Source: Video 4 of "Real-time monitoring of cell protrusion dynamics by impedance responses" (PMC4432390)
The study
The authors follow how cultured cells change their adherent area after growth factor stimulation, using electrical impedance readings from cell-covered electrodes and comparing them with live TIRF microscopy.

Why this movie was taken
It is one of the microscopy experiments in which a drug is combined with EGF (epidermal growth factor). It shows a human mammary epithelial MCF10A cell stably expressing LifeAct-GFP, which labels actin filaments (shown in grey). The cell was deprived of EGF for 6 h and treated with 1 µM Latrunculin, a chemical that binds actin and prevents its polymerization, from one hour before EGF and throughout filming, so there are no frames before the drug. EGF (5 ng/ml) is added at t = 0 s on the printed clock, the fourth frame. TIRF shows only a layer of about 90 nm next to the glass. Single panel, one image every 20 s, from -60 s to 1120 s. Scale bar 10 µm according to the matching figure.

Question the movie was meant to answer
How do the outline and the actin of a Latrunculin-treated cell behave before and after EGF is added?

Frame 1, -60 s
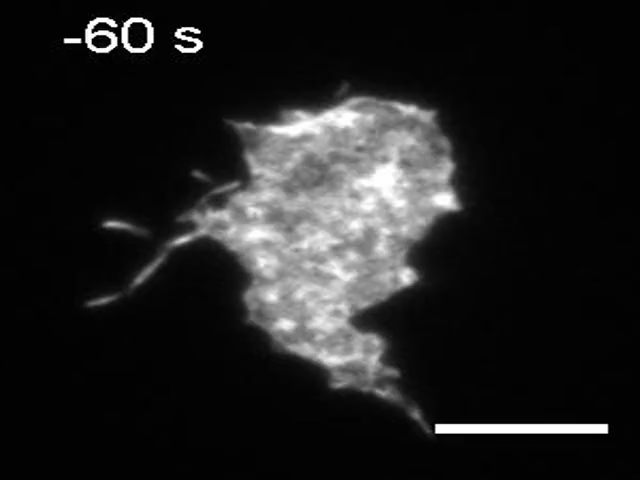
This is the underside of a single MCF10A epithelial cell, where its membrane grips the glass and a thin actin cortex supports it. Normally, actin monomers join filament ends at the cell margin: Arp2/3-branched networks push out lamellipodia, while bundles form filopodia and contractile stress fibres. In many epithelial cells, EGF binding its receptor activates PI3K and Rac, which drive this assembly and spread the cell within minutes. Latrunculin sequesters monomers, so the experiment asks whether EGF can still move the edge when polymerization is impaired.

After an hour of drug and six without EGF, the cell still adheres but its actin is disorganized. LifeAct marks a mottle of patches and one dense clump rather than parallel stress fibres, probably remnants of collapsed filaments, though without a pre-drug frame that cannot be shown. Some actin persists along one margin and at pointed corners, with concave edges between them suggesting tension between remaining anchorage points. Thin processes trailing from one side and a tapered tail resemble retraction fibres left by a shrinking cell; some look broken, perhaps where they leave the 90 nm TIRF layer. No broad, smooth lamellipodium is evident, but one still frame cannot tell whether any edge is moving.

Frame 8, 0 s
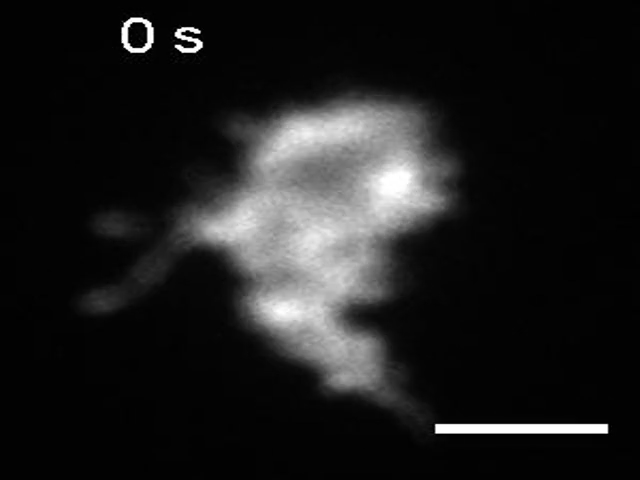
In the last minute before EGF, the cell holds its adherent area nearly constant: through -20 s its pointed corners, concave edges and trailing processes stay in place, and no margin advances or withdraws appreciably. The processes therefore look like stable, anchored remnants rather than fibres being actively pulled in at this moment.

Beneath that steady outline, the actin is not frozen. LifeAct patches brighten, fade and change shape between successive images, while the larger clump and the actin-rich margin persist. Latrunculin at this dose has probably left some filament turnover, although myosin pulling on existing filaments, or membrane moving within the thin TIRF layer, could also reshuffle the patches.

EGF arrives at 0 s, and the abrupt blurring of the whole cell is loss of focus, probably from the addition, not actin dissolving. Receptors may begin signalling within seconds, but no edge response can be judged here; the -20 s outline is the baseline to compare against.

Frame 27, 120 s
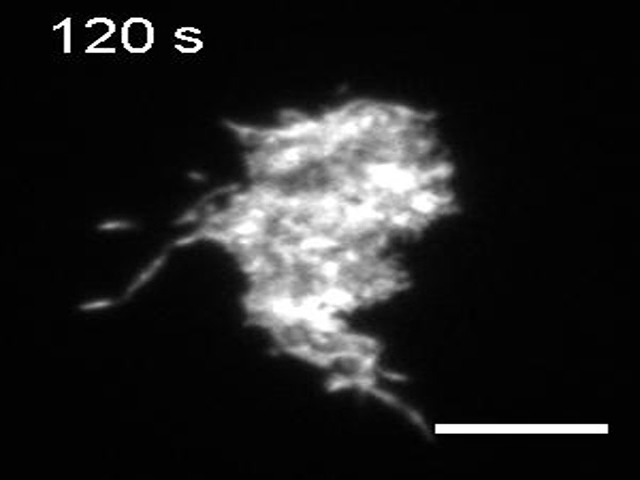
Two minutes into EGF, the cell has given up a little ground on one side instead of spreading. Between -20 s and the first sharper images at 20-60 s, the margin between the blunt corner and the notched lobe pulls back by about 1 µm, losing the bright focus at the lobe tip and leaving a ragged bay. The trailing processes and tail stay in place, so this is not drift, and the LifeAct footprint falls by about 5%. A weakened cortex contracting away from the glass, mechanical disturbance from the addition, or EGF signalling could each release this edge; nothing here separates them. A faint, ragged fringe on the lobe then creeps forward by less than a micrometre without regaining its former line, so no lamellipodium has formed.

The actin inside changes too. From about 80 s, LifeAct gathers into brighter patches separated by darker gaps, with a second focus beside the dense clump and a bright patch at the base of the tail. EGF signalling may be driving local assembly from whatever monomer the drug leaves free, or myosin may be pulling existing filaments into clumps. The ventral membrane settling closer to the glass would also brighten LifeAct, and recovery from the slight blur at 40 s exaggerates the contrast. Either way, the actin reorganizes without being converted into edge advance.

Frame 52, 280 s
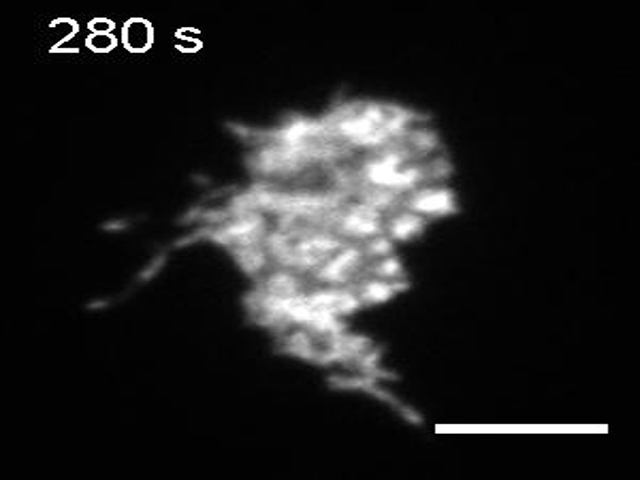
The cell keeps gathering its ventral actin into compact clusters, but still does not spread. From about 180 s, LifeAct along the margin from the notched lobe up to the blunt corner resolves into a row of separate foci, each roughly a micrometre across, and they are distinct by 220–240 s. The clump near that corner tightens, while the patch at the tail base dims and breaks up, so actin is being redistributed rather than simply brightening everywhere.

EGF may be activating Arp2/3 at this edge, where scarce monomer yields isolated clusters instead of a continuous lamellipodium. Myosin condensing a weakened cortex could look the same, and so could slow drug-driven aggregation without EGF.

The concave edge between the foci fills in slightly, but the lobe tip holds its place, so the fringe noted earlier has not grown into a protrusion. The tail tip shortens by about a micrometre and the long trailing process fades, suggesting slight withdrawal or lifting from the glass, though softer focus at 280 s adds to the fading.

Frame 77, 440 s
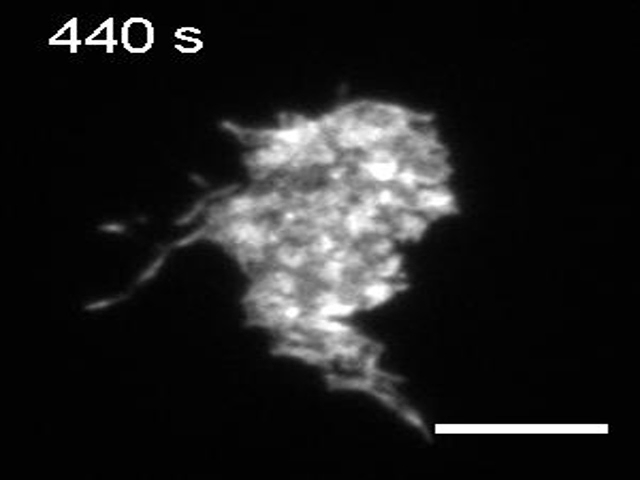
More than seven minutes into EGF, the cell still does not spread: its blunt corner, notched lobe and upper spike hold their places, with only tiny points along the lobe edge and no lamellipodium. The edge that withdrew around EGF addition also remains several tenths of a micrometre behind its old line, so lost ground is not being regained quickly.

The ventral actin softens slightly, but its clustering does not reverse. The marginal foci stay recognizable to about 400 s; by 440 s those beside the concave edge and in the upper lobe are dimmer and more ragged, whereas the foci at the blunt corner and lower lobe persist and the dense clump rounds up. Sharper focus should make compact foci stand out more, so the local loosening probably reflects filament turnover or relaxed contraction, although bleaching could contribute to the general dimming. Neighbouring foci behaving differently suggests local control rather than one cell-wide response, and nothing ties either change to EGF.

The long trailing process is distinct again and the tail tip reaches about a micrometre farther by 400-440 s, so the earlier withdrawal was probably defocus or temporary lifting from the TIRF layer, not lasting retraction.

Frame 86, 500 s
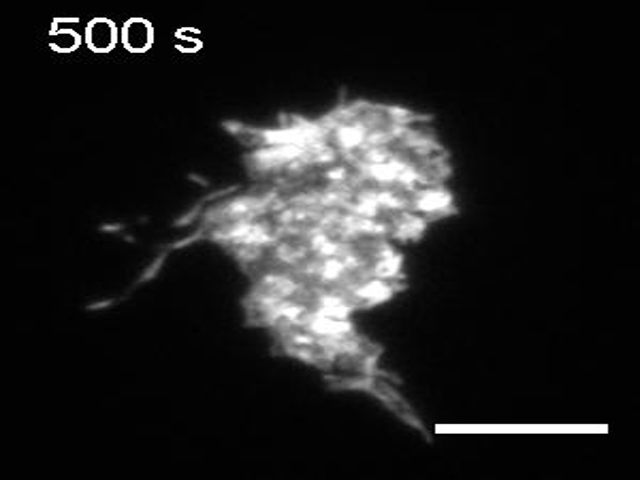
The cell brightens several ventral actin patches while keeping the clustered pattern it already had, and still does not spread. Little changes by 460 s, but by 480-500 s LifeAct brightens along the upper margin, at the blunt corner, in the notched lobe and most strongly at the tail base, which gains about a fifth over 440 s, and a new focus appears under the upper dome by 500 s. The dense clump meanwhile loses its round shape and spreads into an elongated, uneven patch without brightening overall, so actin is partly being redistributed.

Slightly sharper focus or closer membrane contact could add to the brightening. The unequal gains fit local filament turnover or pulses of myosin contraction, with or without EGF. Recovery of the upper lobe also shows that its earlier dimming was not bleaching alone.

The corners, trailing processes and tail tip hold their places, so local actin accumulation is still not becoming edge advance.

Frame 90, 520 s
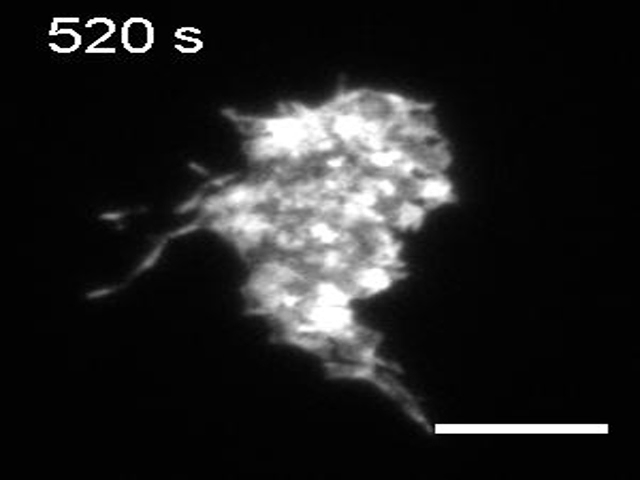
The cell keeps concentrating ventral actin at a few sites while dismantling others, and still does not spread. Continuing the rise seen since 480 s, LifeAct at the upper margin fuses from separate streaks into one broad, intense patch, the focus under the dome widens, and the tail-base patches merge. Over the same 20 s, the dense clump shrinks further and the upper focus of the notched lobe breaks into a dim, ragged mottle, while its lower neighbour stays compact.

Because neighbouring clusters a micrometre or two apart behave in opposite ways, a focus change or the whole cell settling closer to the glass cannot explain it all. Local filament turnover probably contributes, with myosin drawing filaments together as an alternative; neither can be tied to EGF here.

The whole cell, including its isolated processes and tail tip, shifts together by about 0.6 µm, so this is sample drift, not migration or advance of the dome. Relative to those anchors, the outline holds, with only short spikes at the lobe edge.

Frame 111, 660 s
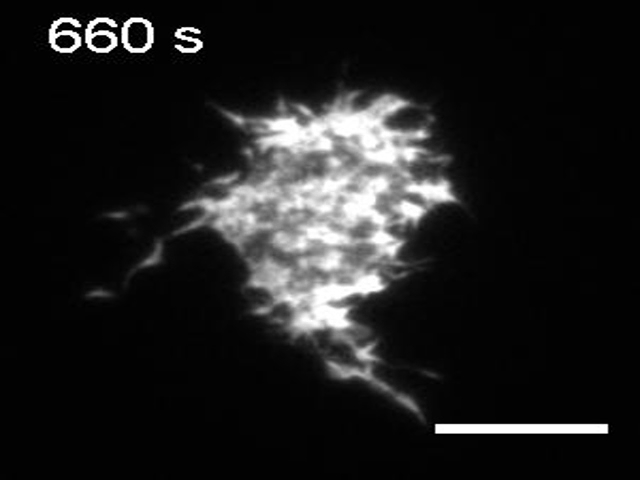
The cell's outline becomes ragged instead of spreading: thin processes lengthen while the cortex between them withdraws or leaves the TIRF layer. From 580 to 620 s, fine points extend one to two micrometres beyond the preceding edge at the blunt corner, the notched lobe and the side of the tail; the lobe's longest one appears within a single 20 s interval. Retraction alone cannot explain tips that pass the preceding edge, so these are probably filopodia-like bundles built from remaining monomer, although existing processes dipping into the TIRF layer could look similar, especially where they appear so suddenly.

The tail opens into strands from 600 s. By 660 s the dome's margin has broken into spikes around a dark gap, the lower margin opposite the lobe has frayed, and the LifeAct footprint has shrunk by about 7% since 600 s. The long trailing process kinks and shows a gap before its outer piece, which stays in place. LifeAct first brightens broadly, peaking near 580-600 s, then resolves into jagged, partly linear streaks, consistent with myosin pulling a weakened cortex inward, or membrane simply lifting. Sharper focus may accentuate the streaks, but would not empty the gaps. EGF may contribute, but the ten-minute delay leaves that uncertain.

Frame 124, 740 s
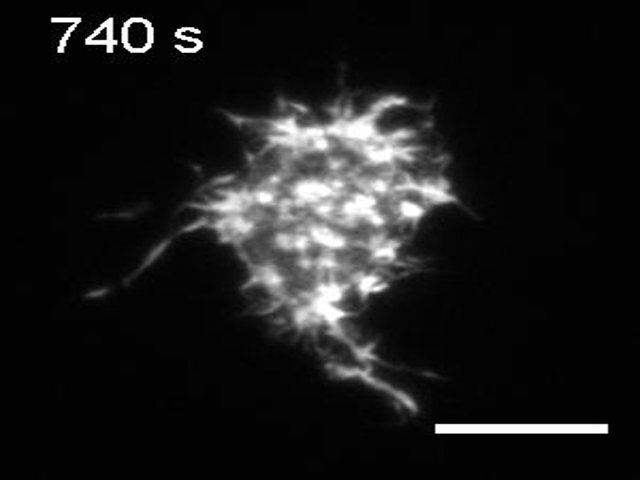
The cell now condenses its ventral actin web into separate clumps while its ragged outline stops shrinking. From 700 s the linked streaks under the centre break up, and by 740 s rounded LifeAct foci about a micrometre or two across stand apart over a dimmer cortex. The bar at the tail base likewise splits into two patches. Myosin may gather filaments that the drug-limited monomer pool cannot replace, but local nucleation is as plausible: in HeLa cortex, star- and aster-shaped actin foci depend mainly on Arp2/3 rather than myosin (PMC5316839). Slightly sharper focus at 740 s adds contrast but would not split the bar.

The fraying therefore does not run on into collapse. The LifeAct footprint bottoms out around 700-720 s, roughly a tenth below its extent at 600 s, and corners and processes stay in place. The spike at the blunt corner and the tail's side branch each reach perhaps half a micrometre farther, while the tail tip draws back by a similar amount. Still no lamellipodium forms.

The long trailing process loses its kink and becomes straight and nearly continuous by 720-740 s, as if slack had been pulled taut or a lifted part had returned to the TIRF layer.

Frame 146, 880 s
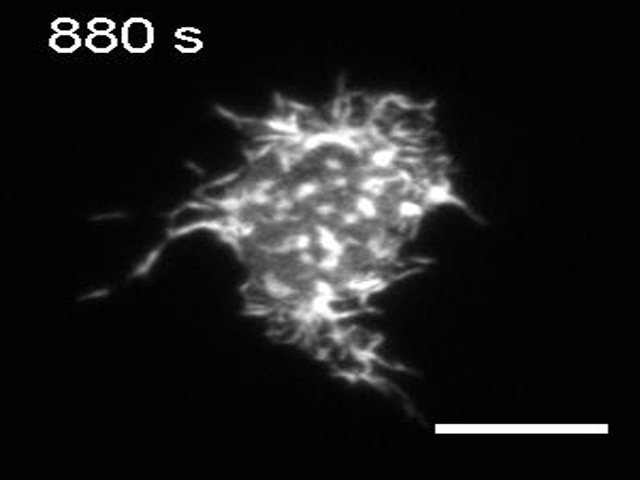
The cell pulls actin out of its tail without releasing the tip. The thick tail kinks by 780 s, and its LifeAct gathers into a clump by 800 s and moves back toward the body, some 2-3 µm by 820 s. A faint thread then spans the vacated ground to the old tip or slightly past it, as expected of a retraction fibre held by adhesion. Lifting out of the TIRF layer could dim the tail, but explains the kinking and progressive clumping less well.

Elsewhere the cell regains contact: fine fibres and cortex reappear along the frayed margins, and by 880 s the LifeAct footprint has recovered more than half of what it lost during the fraying. At the upper margin, patches draw into a smooth arc from 820 to 880 s, with spikes and loops outside it. The arc resembles myosin-bundled actin arcs in other cells, though myosin is not seen here. Several central foci shrink, one opens into a ring before breaking up, and another stretches into a curved strand, so the clumps remain dynamic.

The spike at the blunt corner lengthens slightly, but no lamellipodium forms.

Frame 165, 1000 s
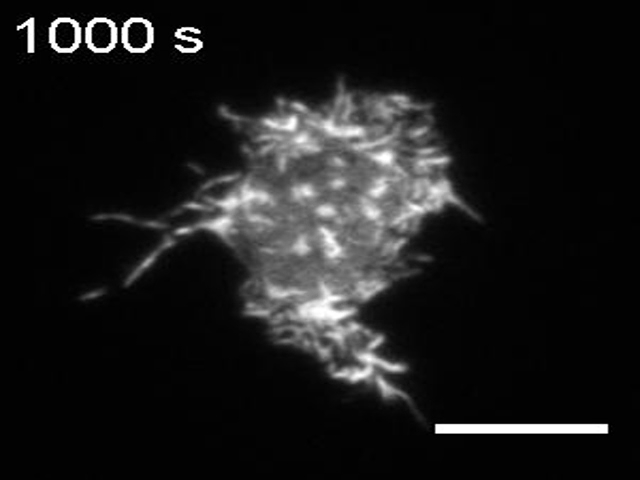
The cell disperses much of the actin it had gathered under its centre, while its anchored outline holds. The upper arc breaks into separate streaks by 920 s, which weakens my comparison with a stable, myosin-bundled arc. From about 940 s the large foci near the blunt corner shrink and dim, and by 1000 s small, faint foci remain over a smoother cortex. Bleaching or slight lifting from the TIRF layer could contribute, but LifeAct brightens at the tail base over the last 20 s, so filament turnover or redistribution probably matters too.

The tail's inward pull has stalled: its tip stays put, and a wedge of actin reaches roughly a micrometre back along the thin thread, while the side branch shortens slightly and thickens. The upper trailing process becomes continuous with the body, suggesting that its gap reflected lost TIRF contact or sparse actin, not severing. At nearly 17 minutes in EGF, peripheral actin remains in short streaks and spikes, without a lamellipodium.

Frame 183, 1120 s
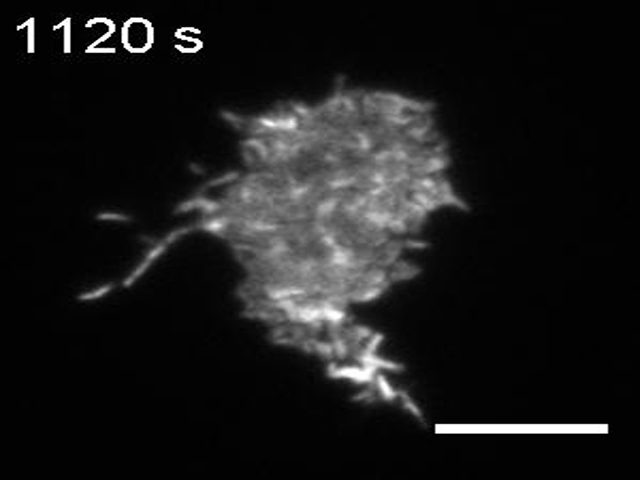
The cell spreads its remaining clustered actin into a finer, more even cortical mesh and refills its frayed edge, ending with a LifeAct footprint almost equal to the one before EGF. The upper streaks soften by 1060 s, the central foci fade mainly from 1080 s, and the oblique central clump thins into a strand that is breaking up by 1120 s. Between them the cortex looks fuller, and much of the ragged dome margin smooths. From 1080 to 1100 s a thin flap fills in around a lobe process, and the concave edge beside it moves out by up to about a micrometre, much of it into ground lost soon after EGF. Defocus or bleaching alone fits poorly, because tail actin stays sharp and bright. Filament turnover or relaxed contraction probably disperses the clusters, while membrane settling closer to the glass could fill the gaps.

The tail behaves differently: actin extends along its thin thread toward the anchored tip, with short side spikes by 1100 s, perhaps from local assembly. The blunt-corner spike shortens by about a micrometre, and the upper trailing process loses its visible link again.

After nearly 19 minutes in EGF, actin remains mobile but no broad lamellipodium has formed, consistent with spreading requiring more polymerization than Latrunculin allows. Without an EGF-free control, the rearrangements cannot be assigned to EGF.

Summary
An MCF10A cell spreads by polymerizing actin against its membrane while adhesions anchor it and myosin pulls inward; Latrunculin limits the monomer supply. Before EGF (-60 to -20 s), this cell holds its outline while LifeAct patches shift beneath it. By 20-60 s after EGF, the margin between the blunt corner and notched lobe withdraws about 1 µm and the LifeAct footprint falls by about 5%. Ventral actin gathers into foci by 220-280 s; these wax and wane locally to 520 s, with no broad spreading. From 580 to 660 s the margin frays: fine processes reach 1-2 µm outward while cortex between them leaves the TIRF layer, taking the footprint to a minimum at 700-720 s, about a tenth below its extent at 600 s. Actin condenses into clumps by 740 s, and tail actin moves bodyward by 780-820 s, leaving a thin thread to the anchored tip. The clusters then disperse and the margin refills, so by 1120 s a finer cortical mesh fills nearly the original footprint, with bright actin remaining in the tail. Residual filament turnover and myosin contraction probably drive these changes, but neither is measured directly.

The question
The movie answers this partly. Before EGF, the outline is stable and the actin mottled but mobile (-60 to -20 s; 0 s is defocused). After EGF, no broad lamellipodium forms and the adherent area does not grow: it dips by about 5% at 60 s, by about a tenth at 700-720 s, and is back to its starting value at 1120 s. By contrast, the EGF-stimulated cell without drug in the paper's Supplementary Video 1 roughly doubles its footprint by 280 s. This fits spreading that needs more polymerization than the drug allows. However, each movie shows a single, different cell, and this one has no pre-drug or EGF-free comparison, so it cannot by itself show that Latrunculin blocked a response or that EGF caused the rearrangements.

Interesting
First, ventral actin goes through one large cycle of clustering and dispersal: contrast between clusters and gaps rises modestly by 240 s, stays nearly level to 600 s, peaks at 720-740 s and returns close to its starting level by 1120 s. The brightest patches are clipped near 200 and 580 s, so small dips are uncertain. Contraction or Arp2/3-driven assembly could cause it; actin stars and asters in HeLa cortex depend mainly on Arp2/3 rather than myosin (PMC5316839). Imaging myosin light chain with LifeAct, with and without blebbistatin, CK-666 and EGF, would separate these.

Second, fine processes pass the preceding edge at 580-620 s despite Latrunculin. Formins or Ena/VASP may still build bundles from scarce monomer. I am moderately sure they extend, since processes dipping into TIRF range could mimic this. Combining TIRF with confocal or membrane imaging, and adding the formin inhibitor SMIFH2 (which also affects myosin), would help.

Third, a margin lost around EGF addition (0-60 s) and frayed at 580-720 s refills almost to its old outline by 1120 s. Persistent adhesions may preserve the footprint, with membrane lifting and resettling between them. The early withdrawal could be EGF signalling or disturbance from the addition, which a vehicle addition would test. The recovery is clear, the mechanism a guess. Paxillin imaging with interference reflection microscopy would show whether adhesions persist and membrane height changes.

